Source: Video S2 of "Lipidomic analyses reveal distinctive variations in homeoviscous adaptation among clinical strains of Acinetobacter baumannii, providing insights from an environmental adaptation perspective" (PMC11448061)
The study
The authors grow six clinical A. baumannii strains at 37°C (body temperature) and 18°C (an environmental temperature) and compare their membrane lipids, growth, biofilm formation and motility.

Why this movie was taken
It is one of a pair made at the two temperatures to go with a plate assay for twitching motility, a surface movement that relies on type IV pili. The strain is AB5075, a virulent reference strain. Exponential-phase bacteria were inoculated by piercing LB agar in a glass-bottom dish and filmed after 4 h of incubation. The file caption and supplementary legend give 18°C for this file; the Results text numbers the two videos the other way round. Single-panel differential interference contrast (DIC), X100 magnification, no fluorescent marker; the cells are the small rods. One image every 2 s for 2 min (61 frames); printed clock 00:00 to 02:00. Scale bar 5 µm.

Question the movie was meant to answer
Do individual bacteria or groups of bacteria change position over 2 min at this temperature, and if so, how and where in the field?

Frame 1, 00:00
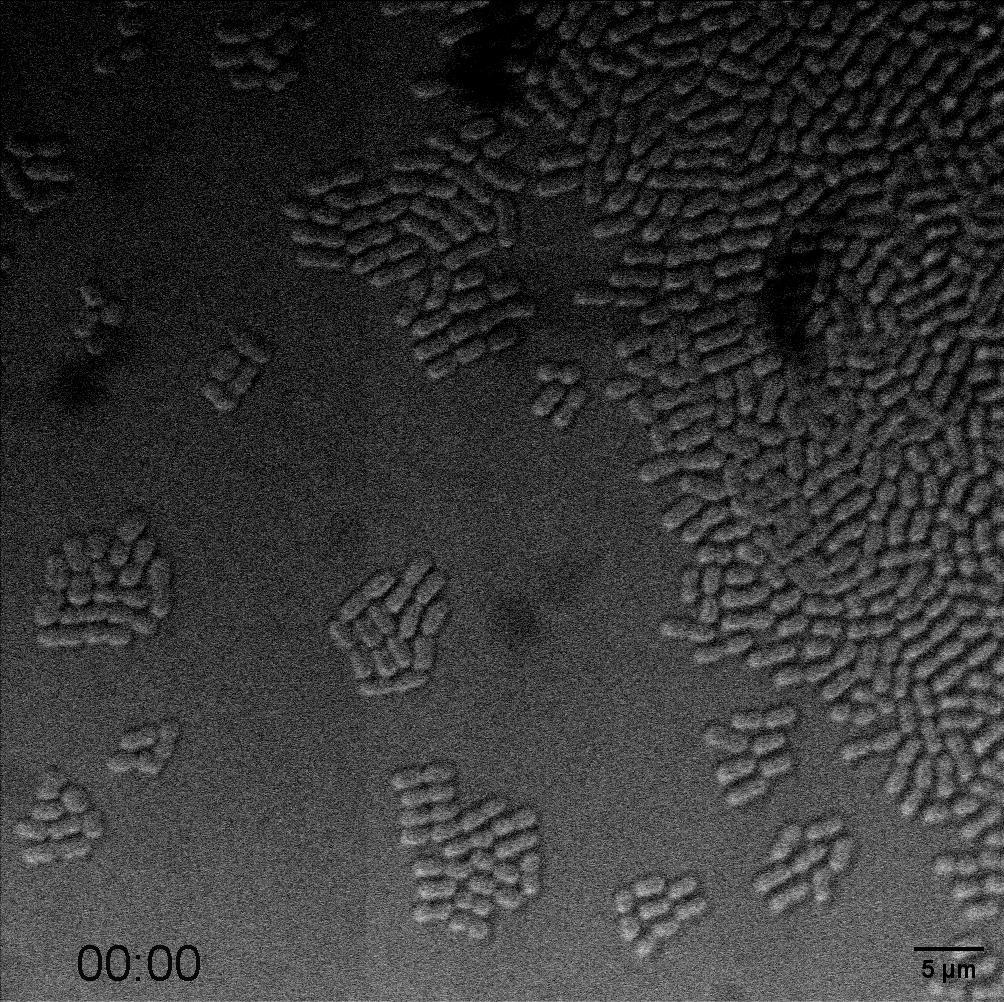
Acinetobacter baumannii lacks flagella, but it can cross a surface by twitching: type IV pili extend from the envelope, attach ahead and retract, pulling the cell forward. Piercing the agar places the bacteria in the thin space between gel and glass, where this movement is usually tested. The pili are too thin to see in DIC, so displacement of cells or groups will be the only readout. Temperature could act through pilus motor activity, envelope properties or growth. The file is labelled 18°C, although the Results text reverses the video numbering.

At the start, the AB5075 population consists of a dense, mostly single-layered sheet with an irregular margin, facing open surface dotted with separate groups of a few to several dozen cells. Neighbouring rods lie side by side or end to end in locally aligned patches, and some are pinched at the middle or joined in pairs, consistent with recent growth and division. Almost no cell is alone. The groups could be clones of single founders, or rafts that left the sheet and remained in contact; one frame cannot separate these. Blurred patches just inside the margin may be overlapping or moving cells. Two minutes is probably too short for much growth, so sizeable displacement would favour motility or passive flow.

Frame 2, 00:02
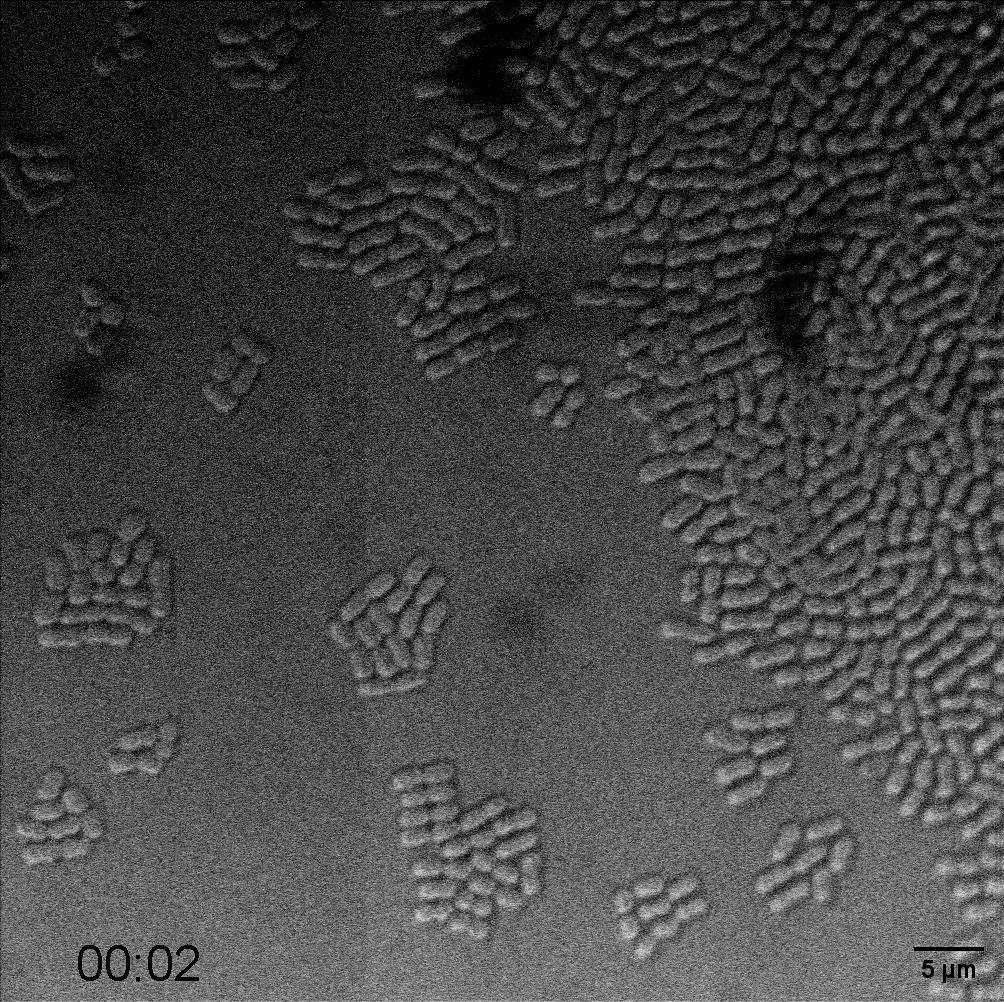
The bacteria in the separate groups hold their positions over these 2 s. The four-cell cluster, its small neighbour and the larger rafts keep the same outlines and cell-to-cell contacts, and the sheet's margin has not advanced. Type IV pili in fast twitchers such as *Neisseria* can move a cell at roughly 1 µm per second (PMC4449605), so a sustained pull at that rate would have shown here. Slower or intermittent retraction would not, and still cells could also be held by neighbours, adhesion or the gel. The general brightening comes from illumination, not the cells. The lack of common drift also argues against bulk flow along the glass.

Just inside the sheet's margin, the poorly focused cells also keep their places. Their fine texture flickers, but so does everything else in this noisy image, so it is not evidence of moving cells. They are probably rods that partly overlap or lie slightly off the plane of the rest of the sheet.

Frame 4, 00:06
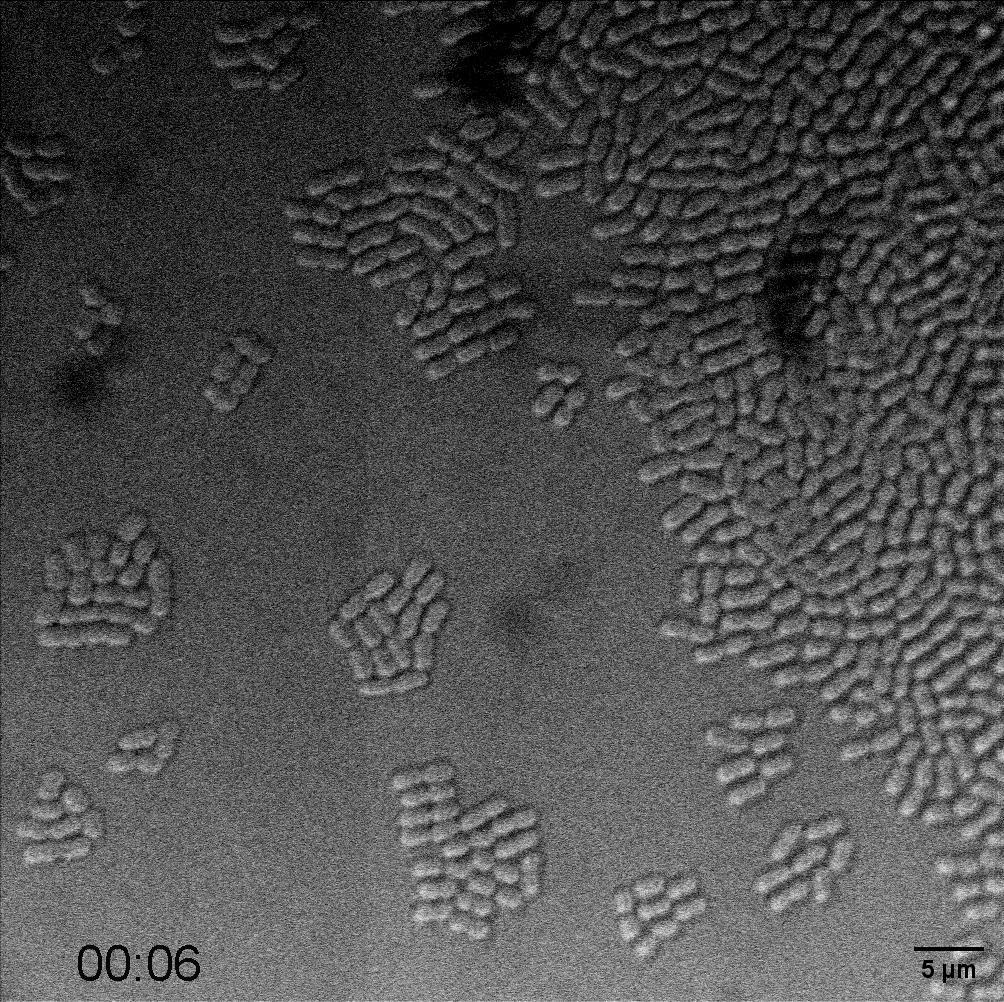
The bacteria in the separate rafts still hold their ground, so the stillness now extends across the first 6 s. Individual rods in the groups beside the sheet keep the same neighbours and orientations, and the cells projecting from the sheet's margin have not moved out. Any net shift is well under a cell width, which argues against sustained pilus pulling at the margin or in the rafts but leaves room for rare, brief retractions. Low pilus activity and firm attachment to glass, gel or neighbours would look the same here. Slight wobble in a few small clusters is no larger than the frame-to-frame distortion.

Just inside the margin, the blurred cells stay in the same narrow strip, each faint outline in its place. Stable overlap, probably where a second layer begins, explains this better than cells streaming through the sheet. No rod there can be followed along a path, and the change in fine texture does not exceed noise.

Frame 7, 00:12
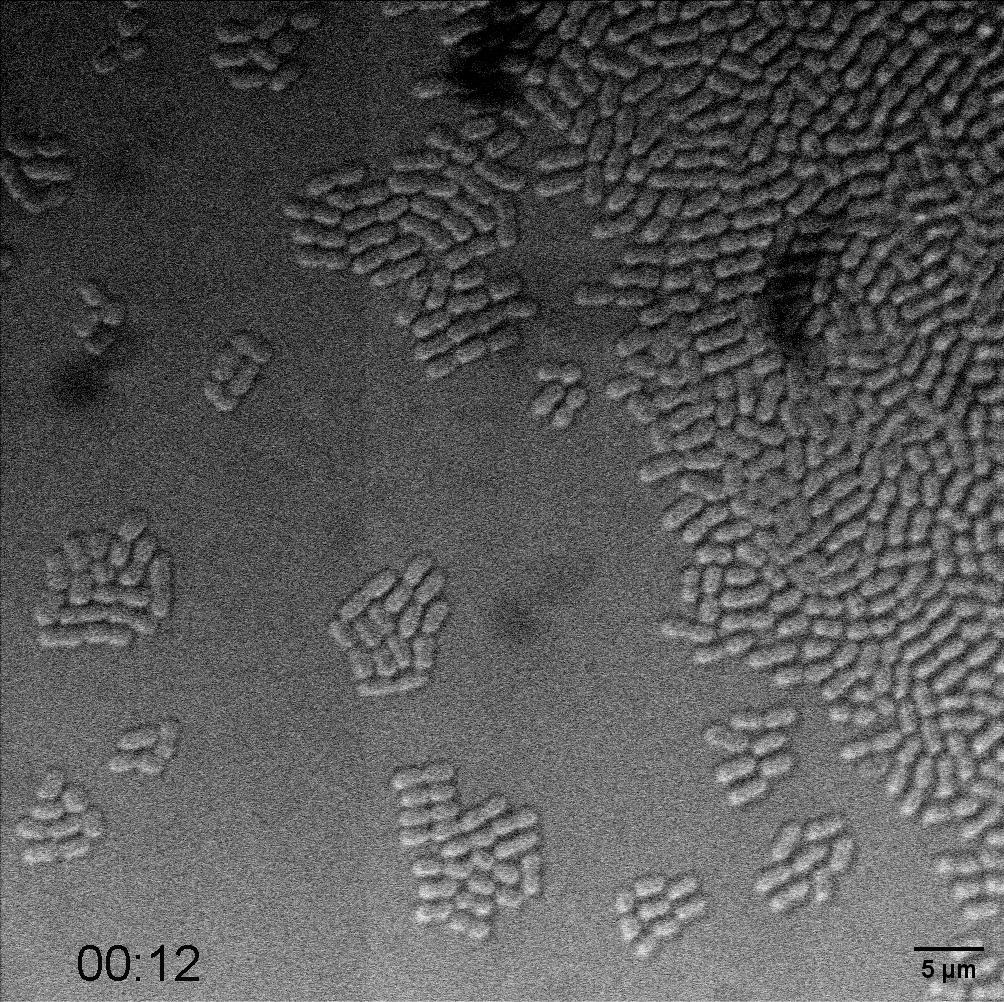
The bacteria attached to the surface still show no net travel after 12 s. The groups beside the sheet keep the same members, contacts and spacing, and the paired rods projecting from the margin remain in place. A net shift under about half a cell width in 12 s means an average below roughly 0.05 µm per second, so even slow, steady twitching is becoming unlikely for these cells. Brief pulls that cancel out, or pili straining against firm attachment, remain possible.

No loose cell can be made out on the open surface next to the projecting pair, which stays empty through the interval. Farther along the margin, a faint ring just off the sheet is poorly focused but stays where it was at the start, so it is not a cell drifting or twitching into view. The absence of loose or freely diffusing cells suggests that nearly every bacterium here is attached or confined. The blurred strip inside the margin keeps its place without spreading.

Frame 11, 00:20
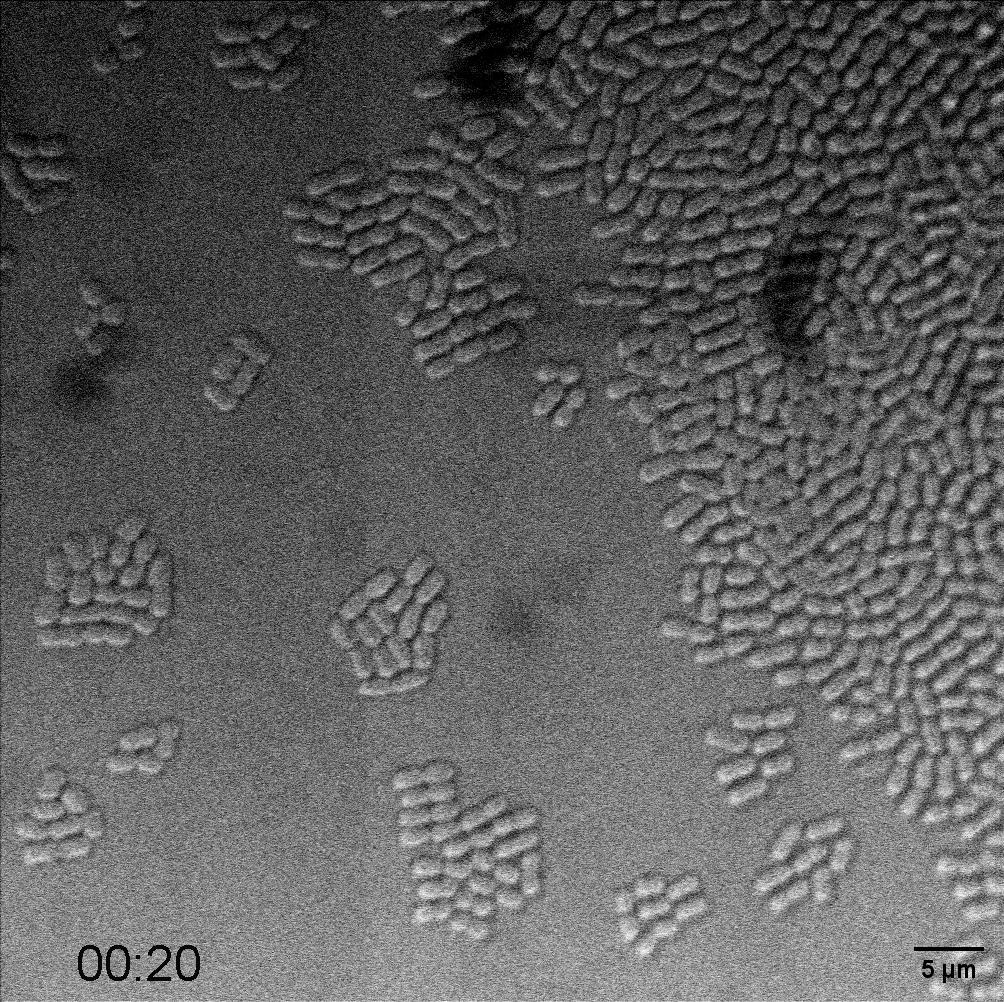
The attached AB5075 cells still do not travel: after 20 s the free-standing groups keep the same members and contacts, and the projecting rods keep their places at the margin. Net displacement under about half a cell width now means an average below roughly 0.03 µm per second, leaving mainly rare or self-cancelling pulls, or pili straining against firm attachment. The open surface between the groups stays free of wandering cells.

Just inside the margin, the overlapping rods keep their outlines and neighbours; no tilting or rocking stands out above the noise.

No group exchanges cells, which fits growth in place but does not prove it. A clone of about 25 cells needs four to five doublings; in 4 h that would be surprisingly fast at 18°C, so some groups may instead have been deposited or assembled together.

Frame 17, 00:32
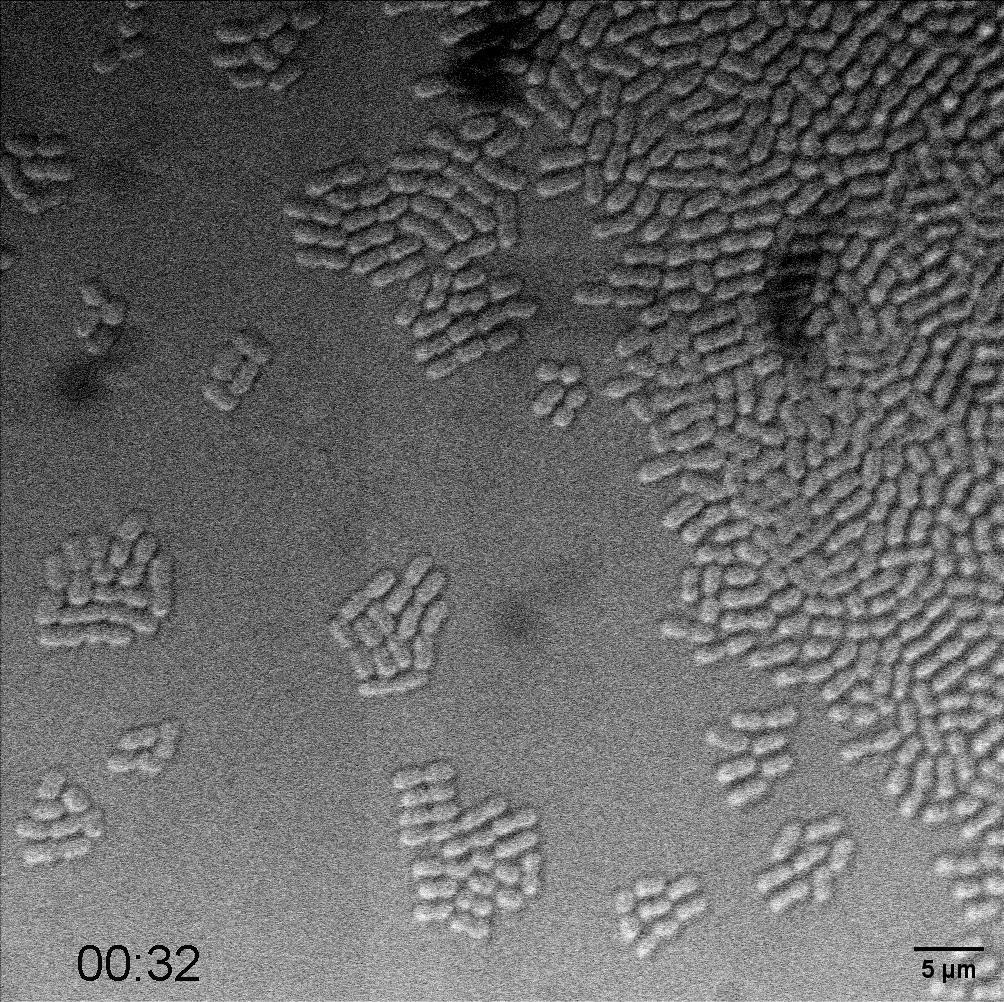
The attached AB5075 cells are being held in place, not merely failing to swim or twitch. A free bacterium of this size would diffuse by a few micrometres in 30 s through Brownian motion alone, yet small groups of four to eight rods keep their positions, angles and contacts. Adhesion to glass, confinement under the agar, or both are probably restraining them, so low pilus activity is not the only explanation for the stillness. Net displacement under about half a cell width over 32 s now puts average travel below roughly 0.02 µm per second. No raft glides or turns as a unit, and the margin sheds no cells.

Just inside the margin, the overlapping rods are as steady as the sharply focused ones. Loosely held cells should jitter under Brownian motion, and none is detected here, so these rods too are probably pinned by the gel or by their neighbours.

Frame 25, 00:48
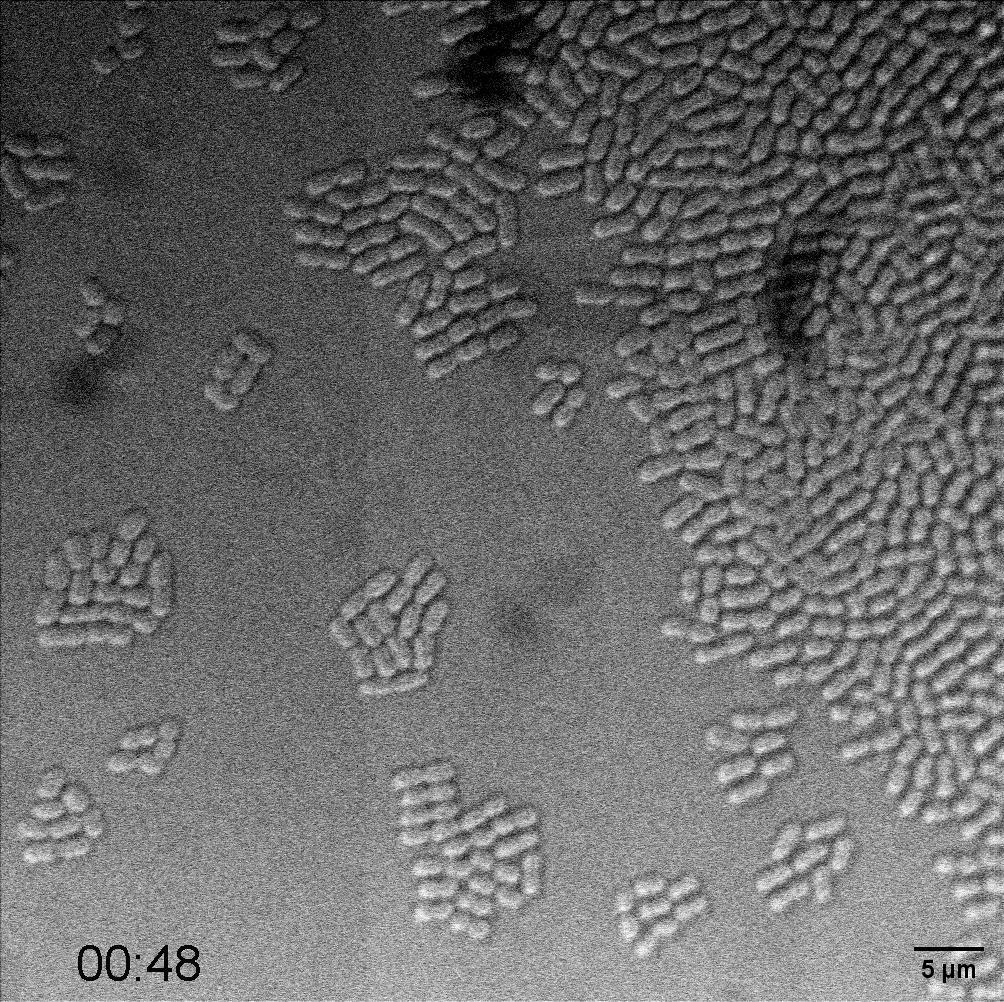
The AB5075 cells remain anchored through 48 s on the scale of a cell, and the evidence is now about the population as well as single rods. Among the clearly resolved cells of the separate groups and the margin, no rod leaves a group, crosses the open surface or swaps neighbours. In other species, twitching is intermittent, with cells pausing and then pulling at different times, so a population with common pulls should have shown at least one displaced cell by now. Net travel under about half a cell width puts the average below roughly 0.01 µm per second. Pilus activity could still be low, or pulls could be failing against adhesion and confinement.

The stillness is not complete. In the largest raft beside the sheet, a pair of stacked rods at the free edge has crept outward by about 0.1 µm, without jumps, and some ten rods at the sheet's margin facing the four-cell cluster have edged outward by about half that. Adjacent rods shift together toward open space, as expected if growing cells behind them push; a pilus would more likely pull in steps.

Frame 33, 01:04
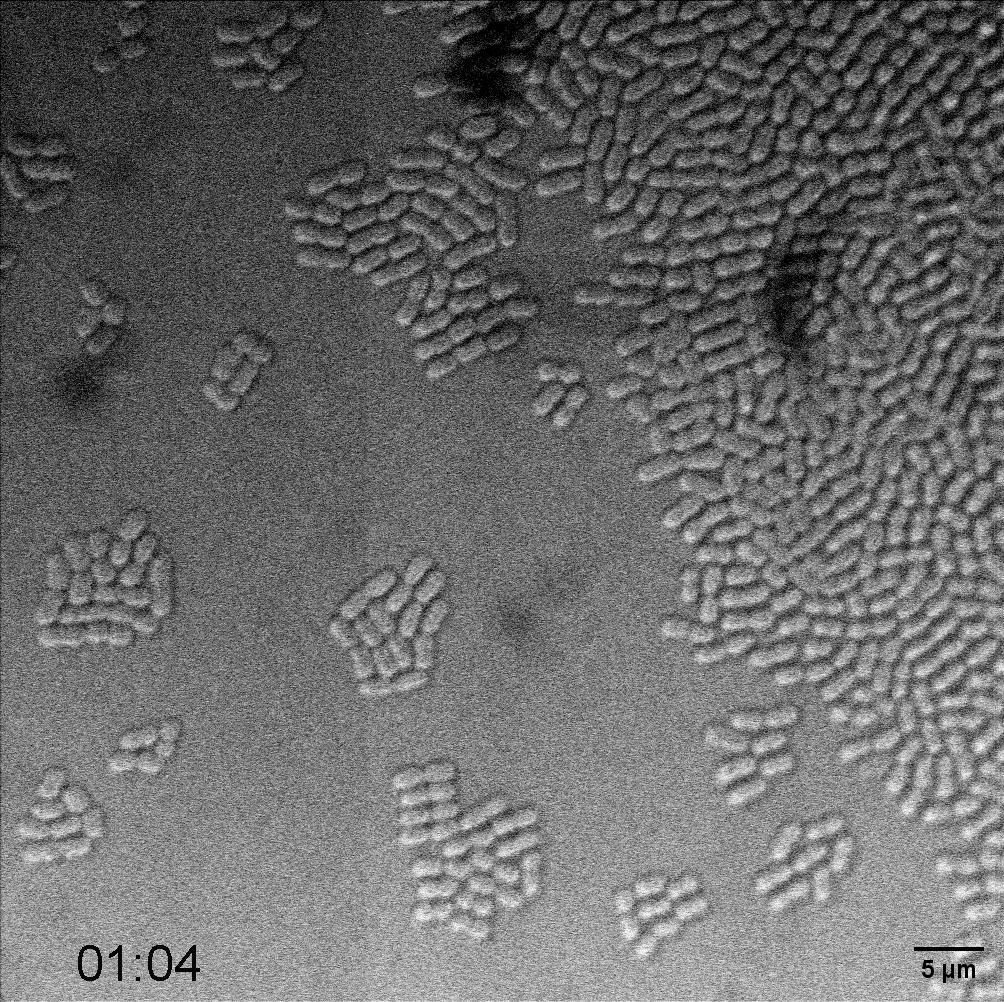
The attached AB5075 cells show no twitching past the one-minute mark, and the case for pulls that cancel out is now weaker. Between 00:48 and 01:04, the rods in the small clusters and the cells projecting from the margin make no out-and-back excursion. Pili could still be pulling against firm attachment, or retracting too briefly or weakly to displace a cell. No raft shifts or turns as a unit.

The slow creep continues at the same pace: the outer rods of the large raft and the bulging part of the margin have now moved outward by about 0.14 and 0.11 µm, and one of the raft rods just behind is turning steeper between its neighbours. Such a slow, steady shift of adjoining rods is probably cells elongating and pushing each other.

The blurred strip inside the margin has kept its place for a minute, which fits a stable overlap of cells. In *E. coli* growing under agarose, crowding pushes cells out of the monolayer into the gel (PMC4208374); that may have happened here before filming, but its formation is not seen.

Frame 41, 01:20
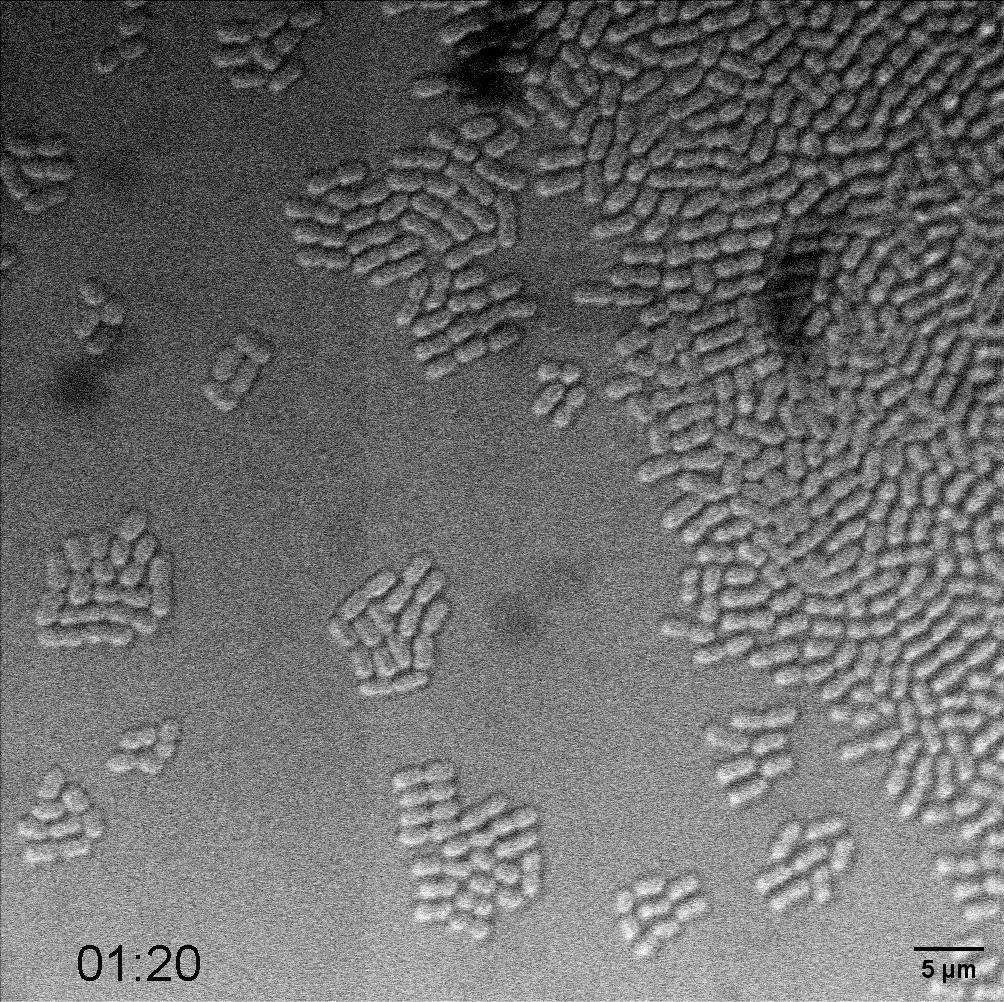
The AB5075 cells show no travel through 01:20, and the loosely packed groups help show what holds them. In the open group just below the sheet and the small cluster beside its margin, the gaps between rods neither close nor widen. Crowding by neighbours therefore cannot be the whole restraint, and each cell is probably held by the glass, the gel or both. In *Neisseria*, retracting pili pull neighbouring cells together into compact, rounded microcolonies. No such tightening occurs here, so effective cell-to-cell pulling is also undetected, although firm attachment could mask it.

The one sign of movement remains slow pushing. The outer rods of the large raft have crept outward by nearly 0.2 µm and the bulge in the sheet's margin by about 0.12 µm, while the tip of the pair projecting farther down the margin has not moved. Net travel under half a cell width in 80 s averages below about 0.006 µm per second. This fits low twitching under these conditions, but cannot by itself attribute it to temperature or settle the video labelling.

